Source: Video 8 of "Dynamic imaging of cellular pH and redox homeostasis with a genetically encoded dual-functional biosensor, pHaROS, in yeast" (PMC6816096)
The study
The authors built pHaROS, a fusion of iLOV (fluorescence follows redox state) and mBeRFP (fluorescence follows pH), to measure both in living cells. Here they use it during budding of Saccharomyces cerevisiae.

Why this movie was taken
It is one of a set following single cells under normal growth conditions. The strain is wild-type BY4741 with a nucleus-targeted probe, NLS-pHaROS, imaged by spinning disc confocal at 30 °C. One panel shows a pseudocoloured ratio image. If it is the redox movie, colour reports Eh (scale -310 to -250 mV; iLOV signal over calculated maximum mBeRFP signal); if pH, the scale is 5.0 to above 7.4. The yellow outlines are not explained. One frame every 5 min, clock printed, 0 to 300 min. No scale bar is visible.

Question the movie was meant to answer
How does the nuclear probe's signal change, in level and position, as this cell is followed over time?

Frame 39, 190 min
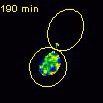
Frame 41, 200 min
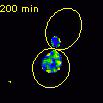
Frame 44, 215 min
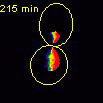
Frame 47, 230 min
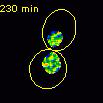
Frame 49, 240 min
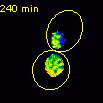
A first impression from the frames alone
The bud lobe fills with little loss from the mother lobe, so nuclear growth may drive entry as much as pulling does. In the frames, the bud lobe goes from a speck at 190 min to nearly the mother lobe's width by 265, yet the mother lobe shrinks only modestly. Earlier measurements in the notes put the rise in total probe area at about 70% after entry in both ratio movies, whereas splitting one sphere into two equal ones adds only about a quarter. It is known that yeast held in mitosis keep expanding the nuclear envelope. My inference is that new envelope and imported nucleoplasm expand through the neck into the bud, instead of a fixed nucleus being towed. Flattening, focus and masking could inflate the area, and some nuclei have straight lower edges (175 and 210 min) that suggest clipping.

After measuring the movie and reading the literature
Bud half of nucleus outgrows the mother's loss
In one yeast cell stalled late in division, the half of the nucleus inside the bud appears to gain more than the mother half loses, but the amount differs between the two colour channels, one normally dividing cell from the same paper does likewise, and published 3-D measurements of normal division already show it.

What cannot be tested comes first: these movies have one optical plane, a ratio display and no envelope or motor marker. True nuclear volume, membrane addition and force are out of reach.

Budding yeast divides its nucleus inside an intact envelope, passing it through the neck. This wild-type cell holds its nucleus across the neck from about 190 to 300 min. The first reader saw the bud lobe fill while the mother lobe hardly shrank, and proposed that growth drives entry as much as pulling does.

The imbalance is in the pixels. In the pH movie the mother lobe falls from 382 to 319 px while the bud lobe reaches 330; total area rises 68%, and estimated volume 45%. Raw fluorescence in Fig. S13C shows the bud filling too. Its size is insecure. The Eh movie of the same cell gives +47% area and +23% volume, falling to +6% by a sphere estimate with a 3 px halo, and its mask follows display colour. A constant-volume split with blur and a bridge predicts +40-52% area. At 15-35 min after entry the Eh volume was even below baseline.

The imbalance occurs in 2 of 2 cells, one stalled and one apparently normal (4 movies). In the normal cell area rises 53-60%, or 22-41% against the last frame before entry, and part of this follows separation of its nuclei. At matched times the stalled cell gains less than the normal one, so nothing marks growth as special to the stall. Published 3-D data on 20 normal cells agree in direction: 4.2 um3 before division, 3.4 plus 2.0 after. Envelope growth during mitotic delay is also known. The nucleus was growing before entry, and that trend gives about half the later volume excess in the pH movie.

Growth as the driver of entry fares badly. If the nucleus swelled through the neck its rear should stay put. Instead the rear edge leaves the cell bottom, 6.5 to 14.2 px in pH and 8.4 to 15.1 px in Eh, while mother area is steady. The nucleus is moved; what moves it is inference. In pH the shift far exceeds earlier drift (7.8 against 2.8 px); in Eh only slightly (5.6 against 4.5). Growth may still help later filling.

The supplement's stills identify this movie as Video 7, so its colour is pH. The paper shows the event in Fig. S13C without plotting size in the figures opened. What is left as new is one stalled example of a known imbalance; a z-stack with an envelope marker would decide whether its volume grew.

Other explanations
1) Constant volume, the extra area coming from splitting, blur, focus, flattening and masking: about 25%. For: Eh movie +6% with a 3 px halo, predicted area 1.40-1.52, Eh mask follows colour. Against: pH movie keeps +44% with the same halo (halo width assumed).
2) Nuclear growth itself drives ENTRY: about 5%. Against: bodily translation at entry, rear edge moving away in both channels with mother area unchanged (pH 375, 382, 380 px; Eh 307, 311, 314 px). Swelling through the neck would leave the rear in place. In Eh the centroid shift is only slightly above earlier drift (5.6 vs 4.5). Growth may still help LATER filling; not separable.
3) Envelope expansion specific to stalled mitosis: about 5% as main cause, possible as contributor. Against: at 15-35 min after entry the stalled cell gains less (+22% and +9% area) than the normal cell (+60% and +53%), so no excess in the stalled cell.

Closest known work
Nearest: PMC5201014 (opened): 3-D nuclear pore mapping in live S. cerevisiae, 20 cells; 4.2 um3 before division, then mother 3.4 and daughter 2.0. Same: total rises, mother loses less than the bud gains. Differs: normal division, true 3-D, 15 min sampling. Left as new: only one example of the same imbalance in a stalled cell, measured in one plane.
PMC10298490 (opened): review; membrane synthesis continues in mitotic delay and the envelope expands next to the nucleolus. Differs: metaphase arrests; no bud-lobe volumes in the passages read.
PMC9375157 (opened): nuclear extension in nocodazole arrest; partial Fas1 depletion prevents it. Differs: drug arrest, extension around the vacuole.
PMC4813296, PMC7619396 (abstracts only): fission-yeast envelope expansion in closed mitosis.
PMC8627559 (abstract only): nucleus inherited late in bud growth.

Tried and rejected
Frame-by-frame trading of mother and bud area: correlation -0.37 (p=0.11) and +0.28 (p=0.26), uninformative. Cell outline areas for a nuclear-to-cell ratio: regions merged with the nucleus, not used. Integrated probe: impossible from a ratio display. Clipping as main cause in the pH movie: rejected (bottom row of 10 px or more only in frames 29 and 43; thresholds agree); in the Eh movie 8 frames have such edges, so clipping is less secure there. Repeated frames: none found. Colour coupling in the normal movies: rho 0.15 (p=0.50) and -0.36 (p=0.09), not significant. Excess growth in the stalled cell over the normal cell at matched times: tested and not found.

